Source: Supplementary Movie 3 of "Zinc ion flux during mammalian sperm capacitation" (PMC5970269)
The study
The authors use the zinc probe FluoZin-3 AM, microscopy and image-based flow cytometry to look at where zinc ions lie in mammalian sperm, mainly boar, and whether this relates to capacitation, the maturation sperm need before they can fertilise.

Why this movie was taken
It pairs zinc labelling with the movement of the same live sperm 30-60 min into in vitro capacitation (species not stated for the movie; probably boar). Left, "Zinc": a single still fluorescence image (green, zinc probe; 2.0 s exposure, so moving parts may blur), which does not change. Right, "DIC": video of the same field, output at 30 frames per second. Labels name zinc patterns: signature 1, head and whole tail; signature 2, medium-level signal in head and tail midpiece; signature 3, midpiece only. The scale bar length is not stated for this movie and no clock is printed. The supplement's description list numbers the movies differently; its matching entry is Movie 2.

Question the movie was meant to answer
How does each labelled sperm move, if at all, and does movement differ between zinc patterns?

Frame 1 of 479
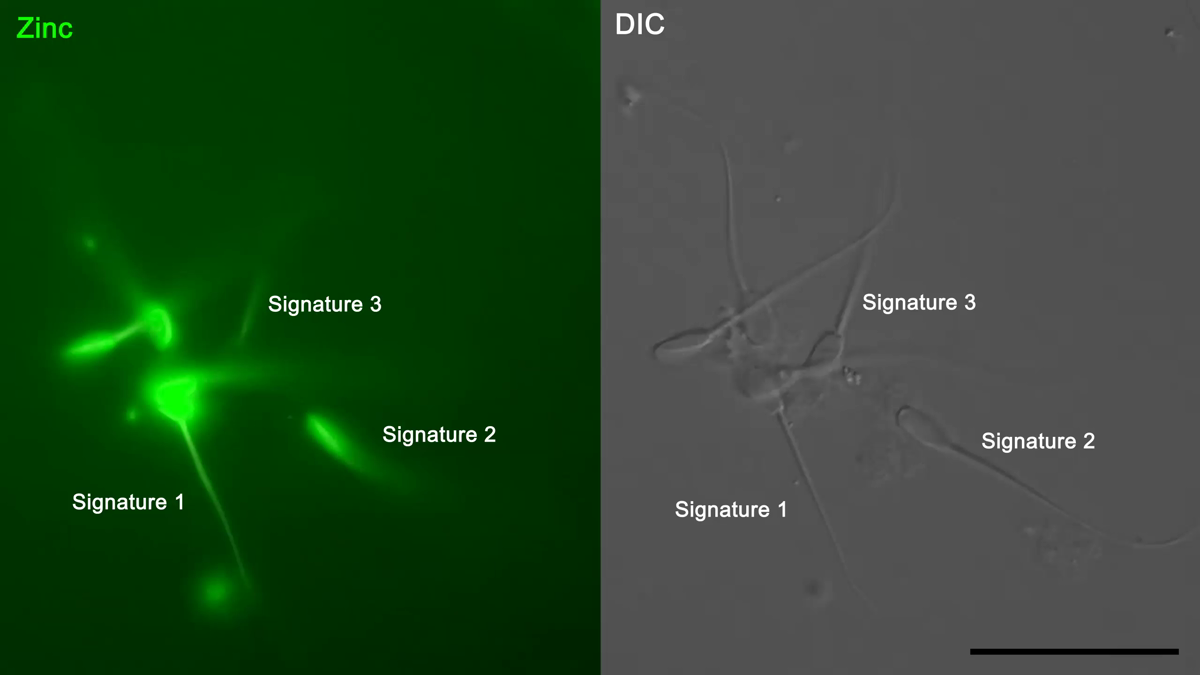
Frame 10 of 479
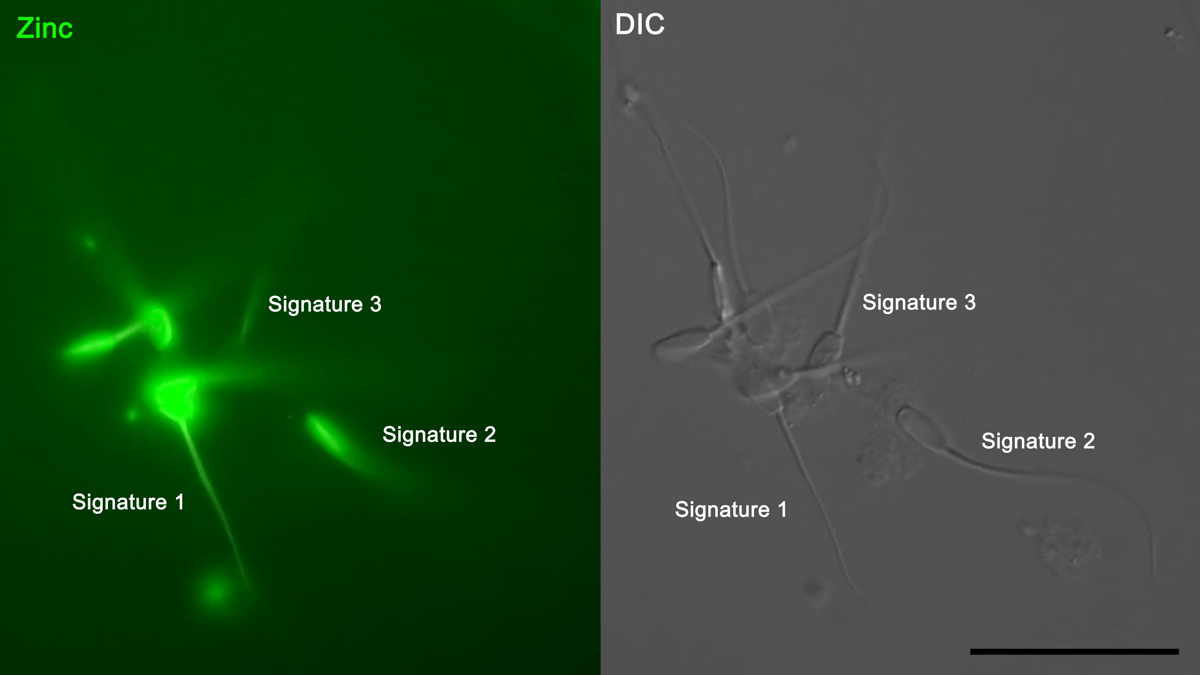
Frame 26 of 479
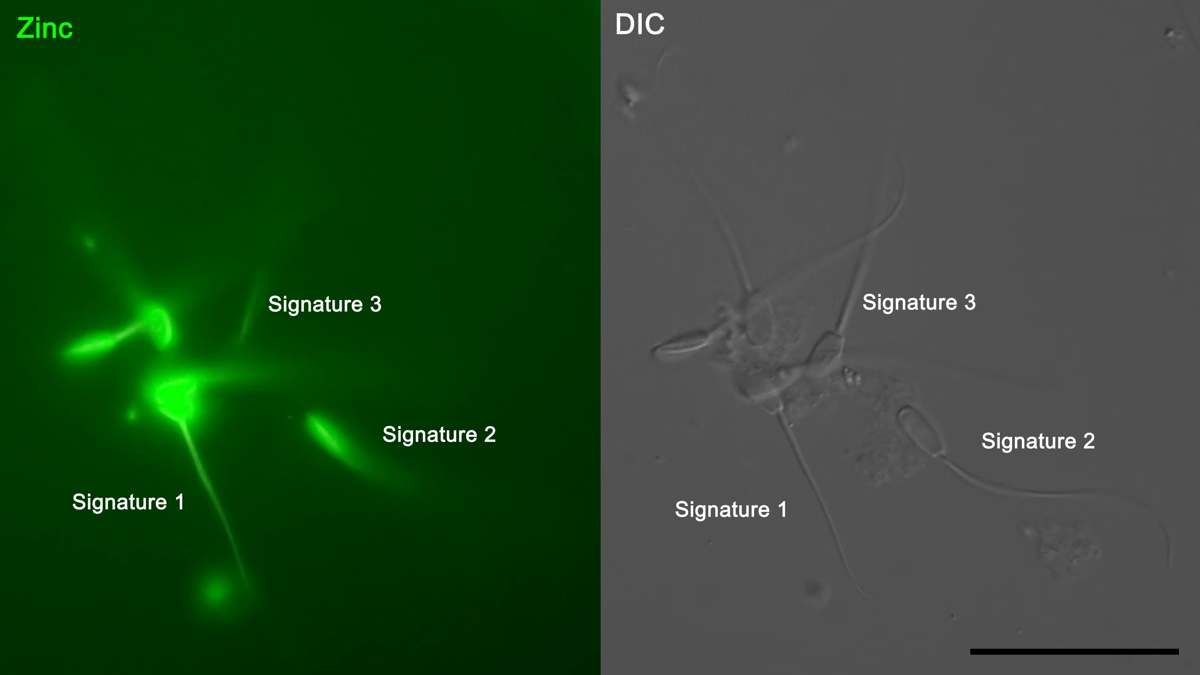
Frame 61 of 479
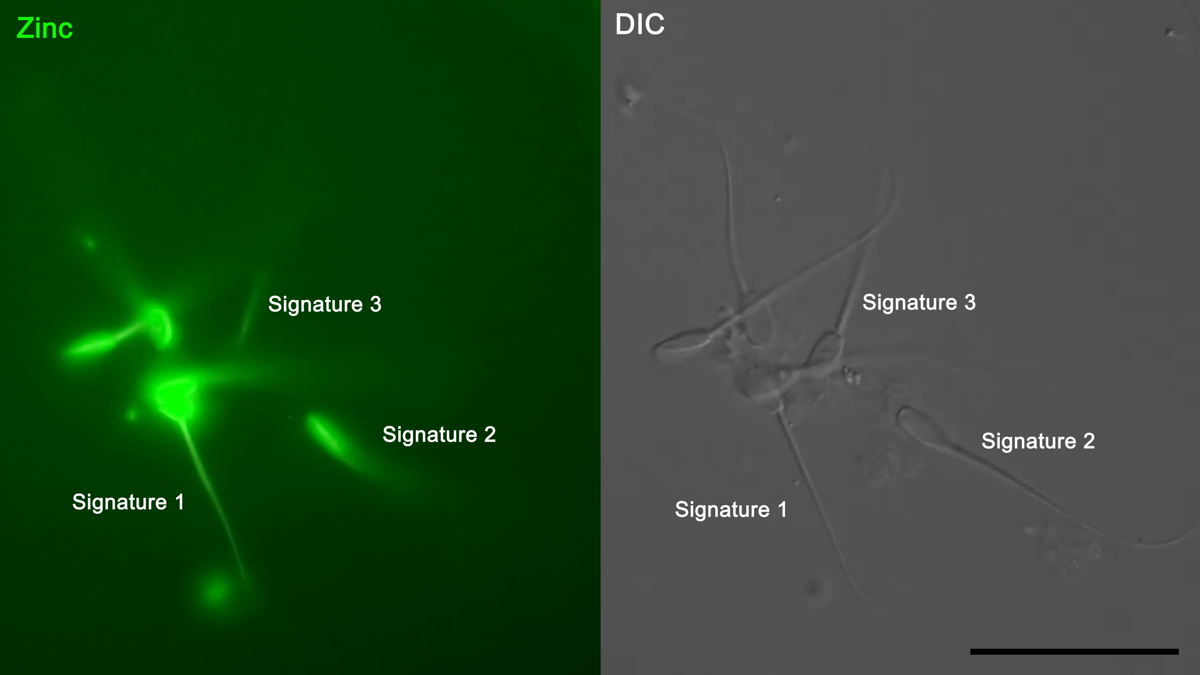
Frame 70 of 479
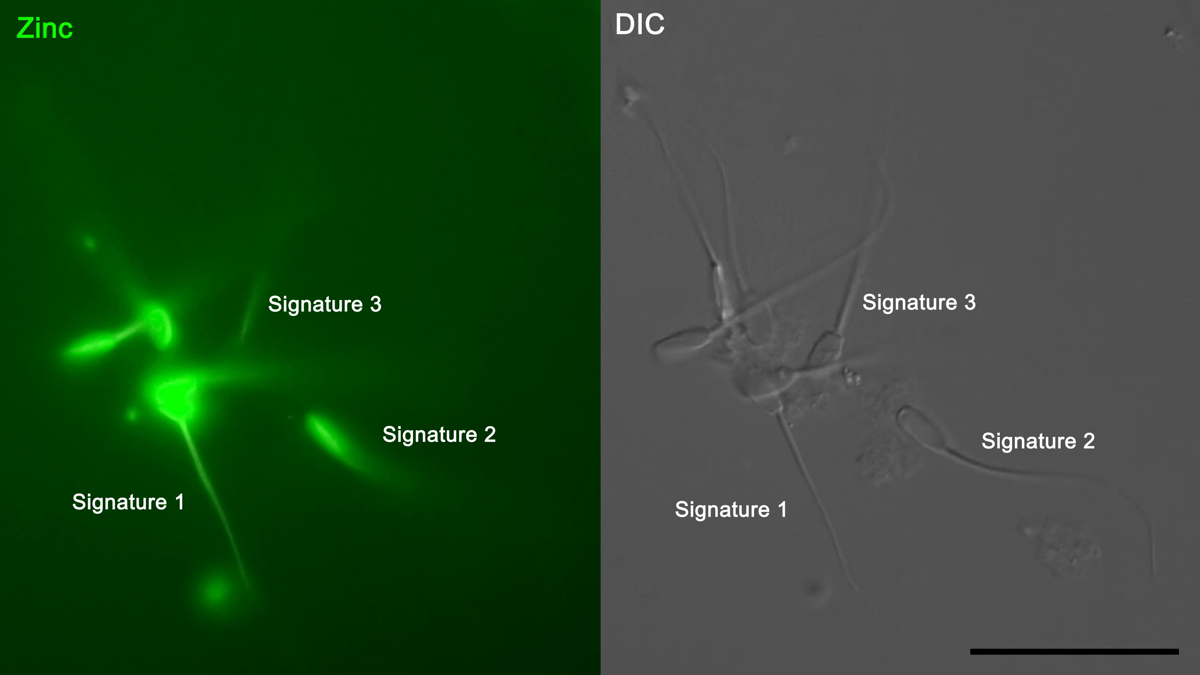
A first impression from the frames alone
The zinc signature may be partly set by motility: only a still tail can show sharp whole-tail signal in a 2 s exposure. Frames: the only sharp whole-tail zinc signal belongs to signature 1, which is straight in most DIC frames. Every strongly beating cell shows haze, a fan, or no visible distal tail in the zinc still. Signature 2's signal widens and fades beyond the neck where DIC shows the tail sweeping. Inference: a tail with equal zinc that sweeps a wide area for 2 s would be spread toward background, so it could be scored as head and midpiece only. Part of the signature 1 versus 2 difference, and its link to movement, could then come from exposure. This does not affect short-exposure or flow data in the study.

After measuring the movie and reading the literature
Beating may hide zinc in sperm tails
In one 2-second zinc picture, the single beating sperm labelled "head and midpiece only" has a faint smear that, when added up, suggests zinc beyond the midpiece, at about one third to all of the level in the single sperm labelled "whole tail", so motion blur may exaggerate the difference between these two cells.

The test that would settle this, strobe imaging or stopping and re-imaging the same beating sperm, cannot be made from these files. What follows concerns one signature 2 cell and one signature 1 cell.

The movie pairs a 2 s zinc picture with live video to link hyperactivation to signature 2, zinc in head and midpiece only. The first reader asked whether that pattern may be partly a blurred whole-tail signal.

The contrast is real: signature 1 is a thin line to about 17 um, signature 2 a fading wedge along its sweep. Against the reader's wording, signature 1's tail does move in the video and is sharper in the still than that movement predicts, so the two panels do not record the same motion. The video is one 2 s clip looped about eight times.

The reader's refuting test was signal summed over the sweep. With a local background, signature 2 carries 0.62-0.97 of signature 1's signal per unit length from 7 to 17 um. With a global background it carries only about 0.3-0.55 beyond the midpiece. I injected blurred model tails into three empty places. By local background the real cell resembles a whole-tail model; a 10 um midpiece fails, but a 14 um labelled segment fits two of the four distal bins. By global background it lies between the whole-tail and midpiece models. A gamma-encoded display would reduce the ratio to 0.57-0.71. So some signal beyond the midpiece is likely; equality with signature 1 is not shown.

Two unlabelled beating cells in the field also have signal out to 22-24 um, 2 of 2, though their paths have gaps. In another movie one non-beating signature 3 tail ends sharply at the midpiece, showing that the measurement can find a true end; the one signature 2 cell there has a weak, out-of-focus extension.

This does not overturn the paper's classes. Fig. 1b shows a sharp signature 2 cell, and the counted populations come from flow images gated on summed tail intensity, which a 2 s blur does not touch. What is weakened is this movie as single-cell evidence that hyperactivated sperm have lost principal-piece zinc.

The authors state that the midpiece fan comes from beating and long acquisition. I found no statement, in the figures or in the passages read of text and reviews, that it could confuse signature 1 with 2. Motion blur is known in general; applying it to these zinc classes is a new case of a known kind.

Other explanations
1) Only S2's midpiece is labelled and it sweeps (authors' reading; 20%). For: movie description; Fig. 1b shows 1 S2 boar sperm with a sharp tail and green ending near the midpiece. Against: blurred 10 um midpiece gives 9-52 and 10-83 at 12.6 and 14.6 um under local background, 246 and 227 observed.
2) Distal S2 signal is mainly glow or poor background (15%). For: global background lowers it; head halo past the tip is 86-107; one empty position gave up to 83-94 at 14.6 um. Against: other empty strips near zero; shape resembles the sweep.
3) S2 has a real but smaller distal signal, 30-70% of S1, and blur hides it (about 30%). This fits the global-background result, and is included in "blur exaggerates".
4) S1 was sharp because immotile. Not shown: it moves in DIC, but was likely quieter during the exposure.
5) S3's midpiece-only pattern is also blur. Rejected for the 1 S3 cell measured, which hardly moves and ends sharply.

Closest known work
Nearest: PMC5970269, the source (passages opened): same cells, fanning and its cause stated; left as new is only the integration test suggesting S2 signal beyond the midpiece. PMC7139966 (passages opened): same lab and live epifluorescence; no blur test in passages read. PMC12820604 (passages opened): signatures by flow; no blur test in passages read. PMC13677949 (passages opened): general widefield motion blur, smear can look like real structure, rotating flagella mentioned; no sperm or zinc found. Six searches found no test of blur as a cause of sperm zinc classes; the search covers titles and abstracts only.

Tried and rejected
A check and one fit failed to run through; a check gave its numbers before a plotting error. First strip integrals were contaminated by labels and neighbours and discarded, as was argmax tracking of S2, which locked onto the label. The 4.9 um S2 bin (339) is spoiled by the label. Window settings gave distal ratios 0.66-1.00 and midpiece ratios 0.29-0.98, the low ones from the label. Gamma 0.6-2.2 tested: distal ratio 0.93, 0.83, 0.71, 0.57 for 0.6, 1, 1.5, 2.2. Stronger blur (16 px) made the whole-tail model fall below S2 near the neck. Head totals not compared because of overlap and saturation. S3 in the main movie lies under its label; the Movie 4 S3 was used. Left-hand cell values before about 10 um cross a bright body and were not used.

